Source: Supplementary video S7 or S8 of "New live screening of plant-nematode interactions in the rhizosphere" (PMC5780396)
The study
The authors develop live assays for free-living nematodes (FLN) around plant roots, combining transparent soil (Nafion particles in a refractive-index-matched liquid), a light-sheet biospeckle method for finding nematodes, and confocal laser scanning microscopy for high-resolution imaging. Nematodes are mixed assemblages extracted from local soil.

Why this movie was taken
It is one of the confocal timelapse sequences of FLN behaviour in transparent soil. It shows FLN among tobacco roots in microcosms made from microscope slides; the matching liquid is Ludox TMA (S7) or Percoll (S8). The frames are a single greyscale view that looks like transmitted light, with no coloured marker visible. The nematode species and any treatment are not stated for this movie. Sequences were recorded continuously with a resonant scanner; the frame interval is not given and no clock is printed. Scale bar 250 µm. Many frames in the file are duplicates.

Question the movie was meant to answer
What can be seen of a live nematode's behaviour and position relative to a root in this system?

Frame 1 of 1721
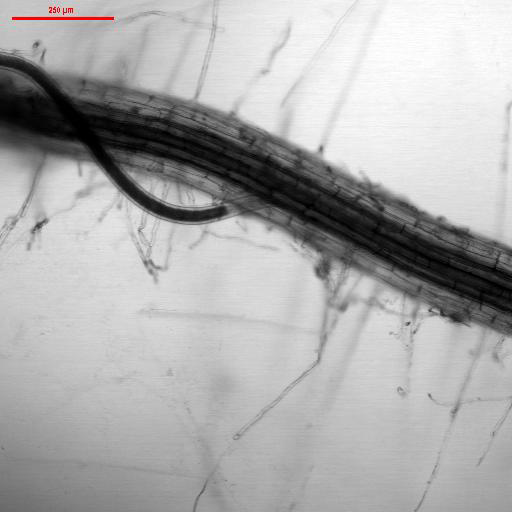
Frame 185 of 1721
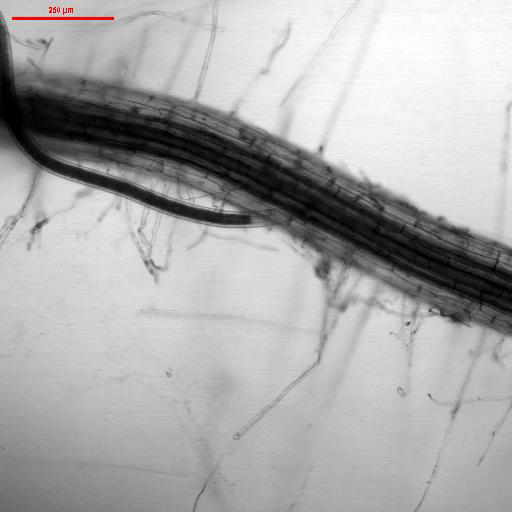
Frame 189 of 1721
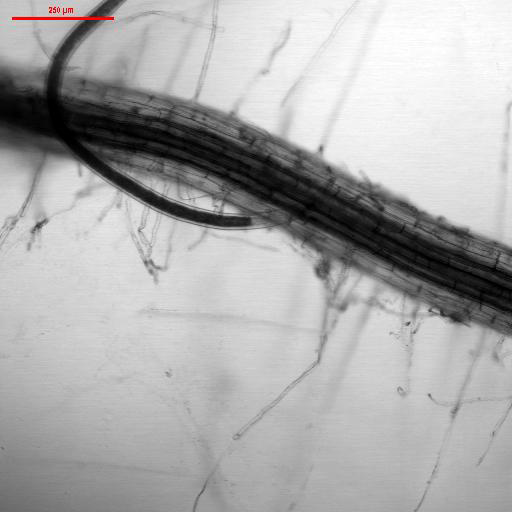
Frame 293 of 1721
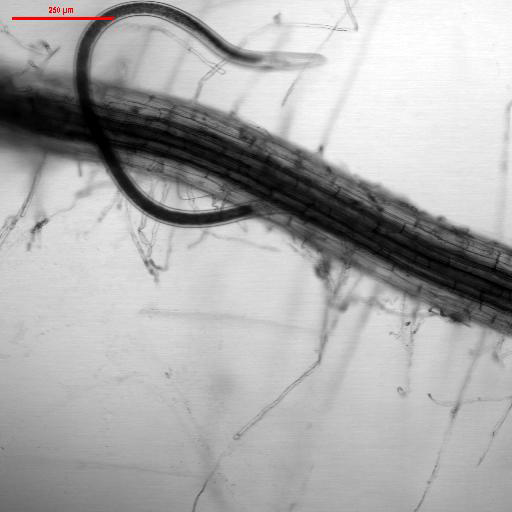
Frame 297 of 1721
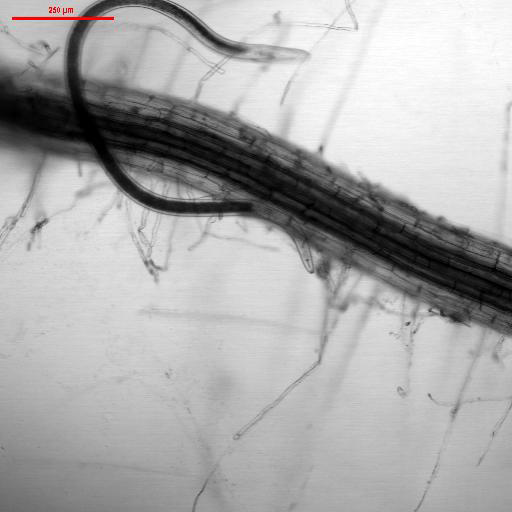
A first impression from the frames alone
The long hair folds like a hinged chain of stiff segments, and its base part seems to be crumpled into the clump. Seen: at frame 1 the hair leaves the clump, runs about 220 µm to a kink, then about 275 µm to a rounded swelling. By frame 1109 the swelling has moved roughly 270 µm, mostly toward the root. When the hair is uncovered at 1593, a sharp corner lies near the clump, again about 270 µm from the swelling, so it is probably the original kink. Only about 70 µm now separates this corner from the clump, and the clump has changed from a blurred blob into a tangle of angular tubes. Beyond the swelling, the thread's distance to its outer bend also stays near 150 µm from 1475 to 1721. Inference: the nematode's repeated passes folded the basal segment at fixed hinges instead of bending the whole hair smoothly. The notes treated the kink, the swelling and the clump as separate events. Lengths are read from contact sheets and are approximate. A turgid living hair would be expected to recoil, so fixed hinges suggest a dead, collapsed or locally buckled wall.

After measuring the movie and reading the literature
A passing nematode folds a long root hair
In one movie of one nematode on one tobacco root, a single already kinked root hair is dragged toward the root and left folded beside a tangle, but tracking does not show fixed hinges and cannot say whether the hair is dead.

What cannot be tested comes first: there is no dye, no z-stack, no clock and no second tobacco recording, so the hair's state, its depth, the owner of the tangled tubes and the cause of movement are not measured. Everything below concerns 1 hair, 1 nematode and 1 root.

The first reader proposed that the worm folds this kinked hair as stiff pieces at fixed hinges, packing its base into a clump.

The movement is real. The far background does not drift and the swelling holds still to about 0.06 px at first. Large motion begins near frame 643, as the worm's head works at the hair's base. The swelling travels 273 µm, mostly toward the root, by 1108. The kink lies 110-112 px from the swelling in 8 of 9 traced frames up to 718, with hand-placed waypoints, and a corner is again about 110 px away at 1591-1621. The reader's lengths are good.

The hinge idea fares badly. The kink opens from 30-39° to no more than 9°. Of four later episodes with a visible fold, one matches 110 px; the others are about 140 px (718-787), 80-84 px (1108-1438) and about 80 px in Fig. 6c. Wall markings show the outer 66 px hardly foreshortened at 1108, so a single straight tilted rod does not reconcile these, although tilt of the upper part might. The thread keeps its length in 12 of 12 frames, but its inner bend rises from 18° to 77° and falls to 38° as the swelling nears and leaves a nearly fixed outer bend: a flexible strip between a moving and a held end.

Some results count against the worm as sole mover. The swelling shifts 4 px between 346 and 394 with no contact seen at 394. The 50 µm jump at 1450-1453 could be a snap or a time gap, as the worm changes more there too. At 1588-1591 a gap probably hides the motion.

Only about 50 µm of hair shows between corner and tangle at 1594, so packing of the base is plausible, but other hairs enter the clump and one tube has its own free end. The late return coincides with the worm dragging the base, so recoil is untested.

The text I read is silent, but Fig. 6c prints the folded state. MOESM6 matches this file wherever compared. The nearest other paper opened is elastic buckling of live Arabidopsis hairs. Verdict: one hair folded during a nematode's passage, ordinary mechanics; hinges and death not shown.

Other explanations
(1) Stiff segments with fixed hinges, hair dead or collapsed. For: 110 px recurs once; thread length constant in 12 of 12 frames. Against: 3 of 4 later corner episodes differ, kink straightens to ≤9°, thread bend graded and partly reversible. Wall state untested. 0.15.
(2) Tilt in depth changes apparent lengths. For: the hair blurs toward its upper end at 1108-1378 and looks paler and blurred toward the corner in Fig. 6c. Against: the first 66 px are not foreshortened at 1108. Tilt or curvature of the upper part alone stays open; if true it would rescue a single corner. 0.4 as a contributor.
(3) The angular tubes belong to other hairs. For: several filaments join the clump at frame 1, and one tube has its own free rounded end at 1525 and 1594. 0.5 for most of the tubes.
(4) Elastic recoil of a living hair. The swelling returns about 22 px inward at 1681-1720, but the worm is then crossing the base and tangle, so drag and recoil cannot be separated. 0.3.
(5) Liquid flow or root movement rather than contact. For: the 4 px shift at 346-394 without seen contact. Against: root and far boxes do not move. 0.1 for the large moves.
(6) Stage drift: rejected. Time gaps in the file: likely at 1588-1591, possible at 1450-1453.

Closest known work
PMC5780396 (opened): the source; displays the folded hair in Fig. 6c but, in what I read, does not describe or measure it. PMC12886323 is the nearest other paper opened (passages): single growing Arabidopsis root hairs buckle against an elastic microplate, modelled as elastic cylinders, wall modulus about 350 MPa. Same: a hair bending under load. Differs: live growing hair, calibrated load, no animal, no folding. Left as new: one tracked example of a hair folded during a nematode's passage. Not opened: PMC6921579 (biospeckle nematode assay), PMC4753853 and PMC6671945 (hairs as anchors). Searches for nematodes moving or damaging root hairs found nothing closer, but titles and abstracts in open papers are a narrow search.

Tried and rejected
Automatic tracing from swelling to corner at 1591-1621 failed because the path jumped onto the worm; straight-line distances from the tracked swelling to the hand-read corner were used. Wall-marking matches after 1453 were ambiguous, with a background line crossing the hair, so late foreshortening was not measured; matches at 787 and 835 were also poor (scale 1: r=0.30 and 0.23). A tracker on a supposedly static spot drifted onto the worm and was replaced by box registration. Near-duplicate frames could not be separated by difference because compression noise exceeds 1 grey level. No tool calls remain, so nothing further could be run at this check.

